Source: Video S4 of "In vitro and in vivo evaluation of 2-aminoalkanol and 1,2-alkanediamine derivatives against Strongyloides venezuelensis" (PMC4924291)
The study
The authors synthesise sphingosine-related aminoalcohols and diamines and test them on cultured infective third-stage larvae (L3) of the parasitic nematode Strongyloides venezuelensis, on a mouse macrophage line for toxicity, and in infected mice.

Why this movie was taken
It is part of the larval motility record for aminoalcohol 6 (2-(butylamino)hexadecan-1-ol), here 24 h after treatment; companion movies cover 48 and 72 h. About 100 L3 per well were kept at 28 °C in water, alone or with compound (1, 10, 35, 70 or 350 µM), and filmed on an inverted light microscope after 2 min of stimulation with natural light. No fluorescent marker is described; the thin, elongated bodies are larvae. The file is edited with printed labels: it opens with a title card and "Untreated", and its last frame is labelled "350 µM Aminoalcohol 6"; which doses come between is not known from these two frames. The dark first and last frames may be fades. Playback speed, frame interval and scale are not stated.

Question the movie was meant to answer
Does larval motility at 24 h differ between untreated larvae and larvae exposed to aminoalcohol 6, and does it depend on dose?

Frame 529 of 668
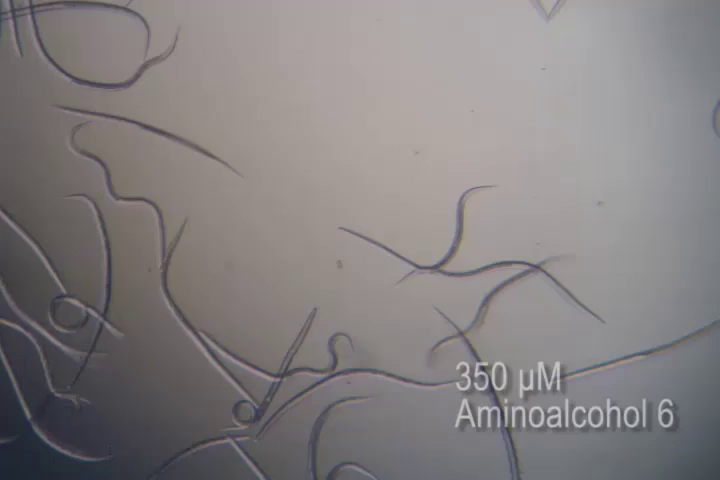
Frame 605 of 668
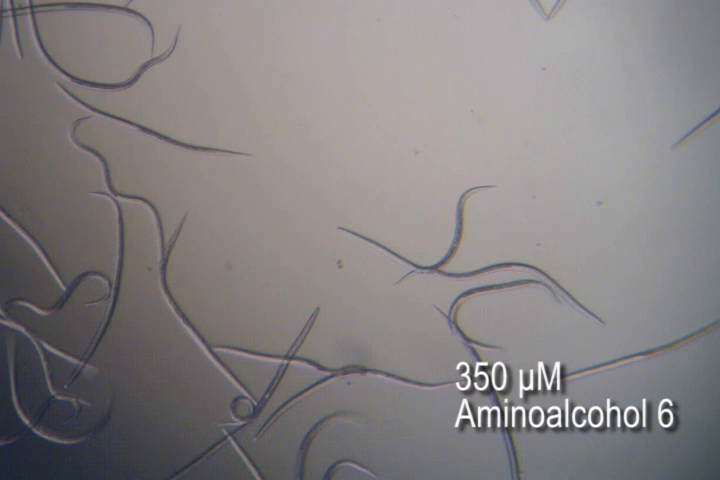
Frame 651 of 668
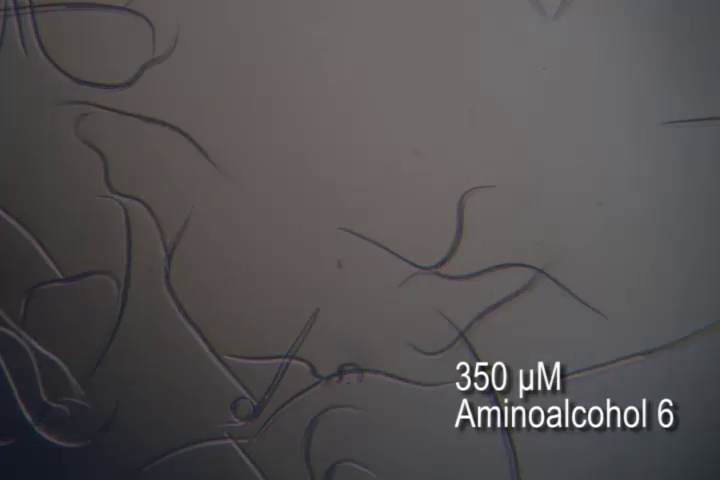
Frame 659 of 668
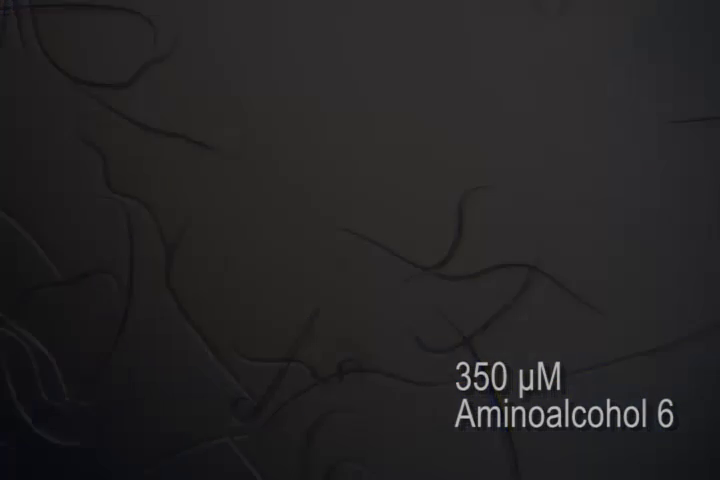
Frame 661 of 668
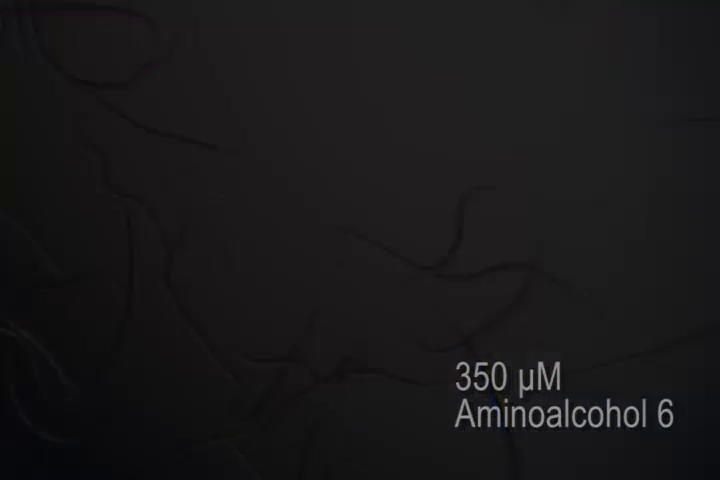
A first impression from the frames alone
At 350 µM the strokes may be nearly normal in speed but rarer, so initiation rather than contraction would be impaired. Seen: the upper-left shaft changes little for long stretches, then changes bend noticeably within a few frames (605 to 609, and from nearly straight at 643 to a clear arch at 651). The pale-ended larva moves from straight to curved between 605 and 609. The left ring is held for more than 40 frames, then is largely unrolled by 591. An untreated larva reversed in about ten frames, so individual strokes here can be comparably quick. The notes and summary say mostly that these larvae bend slowly. Inference: long pauses between quick strokes would point to reduced motor drive or arousal. Uniformly slow strokes would point to muscle or energy failure. The low outline-change value cannot separate these two.

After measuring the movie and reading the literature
Top-dose larvae mostly bend slowly, not just rarely
In this one field at the highest drug dose, four of five moving groups of larvae bend several times more slowly than untreated larvae and somewhat more stop-and-go, while one larva still makes near-normal quick strokes, so normal-speed strokes that are merely rarer do not describe the field.

Do larvae at 350 uM aminoalcohol 6 make normal strokes less often, or weaker and slower ones? The decisive tests (single larvae at the original frame rate, touch or light during filming, replicate wells) cannot be run on this movie. What follows rests on one field per dose.

Of the four motions cited, two are real quick strokes. The pale-ended larva's tip moves 11-13 px per new image at 607-609, near the untreated peak, and the upper-left shaft arches between 637 and 651, as long as an untreated half-stroke but half as large. The shaft's supposed change at 605-609 is about 1 px, and the ring unrolls gradually over about 577-595.

Editing matters too. Duplicate-jump-duplicate triads recur about every 40 file frames in five of five clips of this movie. The shaft's two most abrupt steps, at 549 and 629, fall on them; the cited windows do not.

With jumps and near-duplicates removed, median peak speed is 3.4 px per image at 350 uM against 11.3 untreated, and median speed 1.05 against 4.9. In 25 of 26 moving tiles the peak is below the untreated lower quartile; by cluster, four of five peak at 2.2-4.1 and one, the pale-ended larva, at 10.9. At 48 h it is 0 of 18 tiles and 0 of 4 clusters. Cutting untreated motion into pauses with intact strokes would leave peaks of 6.4-9.4 and an obvious second speed class; neither is found.

Several results go against simple uniform slowing. Steps under a quarter of a tile's own peak make up 0.37, against 0.09-0.12 in slowing simulations. The two speed components at 24 h are at the edge of separable (Ashman D 2.11). 16 of 26 tiles exceed the slowest untreated tile. A mixture of moderately and strongly slowed phases fits better, so a minor start-up deficit remains possible. Nor is there a smooth dose curve: 70 uM equals untreated, 35 uM is intermediate.

The paper reports dose- and time-dependent loss of motility without kinematics in the passages read, and neither figure shows motility. The nearest opened relatives, swim-quiescence switching and weak thrashing in sphingosine kinase mutants of C. elegans, do not test this compound. Seen: slower, more uneven bending in this field and the 48 h field. Untested: whether nerve, muscle or energy supply fails.

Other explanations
1. Pure initiation defect with normal strokes (about 5%). For: pale-ended tip bursts, shaft stroke 637-651. Against: peak falls in 25 of 26 tiles; simulated gating does not match; the shaft also rises and falls slowly at 585-621.
2. Mixed slowing plus a genuine start-up deficit (about 15%). For: excess intermittency at 24 h (0.37) and 48 h (0.40) and the mixed simulation. Against: at 48 h untreated intermittency is itself 0.25 and the slow simulations give 0.19-0.22, so the excess there is smaller; one field per dose; tiles are not larvae.
3. Bursts only from dropped frames (about 3%). For: shaft steps at 549 and 629. Against: 567-571, 605-609 and 637-651 are off the cadence.
4. Focus, attachment or entanglement slowing these larvae (about 2% for the whole field). Not excluded for single larvae; the 48 h field agrees with slowing.

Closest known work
Nearest: PMC4924291 (source, passages read). Same: the movie and the dose-dependent loss of movement. Left as new: only the descriptive split of slower strokes vs intermittency in one field, and the video cadence; no mechanism.
PMC2834598 (opened; abstract passages returned): C. elegans in liquid alternates swimming and quiescence; same kind of pause behaviour, but genetic and another species.
PMC5613162 (opened, passages): sphk-1 mutants of C. elegans thrash less, sphingosine kinase linked to acetylcholine release; no drug, no stroke speed.
PMC7466757 (opened, passages): doxepinone lowers C. elegans thrash rate; different compound, bend counts only.
PMC11174433 (abstract only): sphingoid-base accumulation with reduced motility and perturbed muscle fibres in C. elegans.
PMC2729753 (abstract only): automated thrashing assay.

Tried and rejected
First shaft tracker jumped to a neighbour at 629-639; replaced. Read 547->549 first as a fast stroke; rejected as at least partly a skip because all larvae step up and the position recurs every 40 frames. First flow run timed out, rerun. First tile statistics left near-duplicates at 350 uM and the 48 h jump steps in; cleaned in a check: intermittency fell from 0.42 to 0.37 (24 h) and 0.47 to 0.40 (48 h), peaks hardly changed. The earlier one-hump histogram was replaced by a mixture fit with a positive control. That fit prefers two components in untreated data too (BIC gain 215), so the BIC gain alone does not show pausing. The outline-change measure saturates in untreated clips. The untreated larva's trace clips its window after about frame 123. Real-time units impossible: source frame rate unknown.

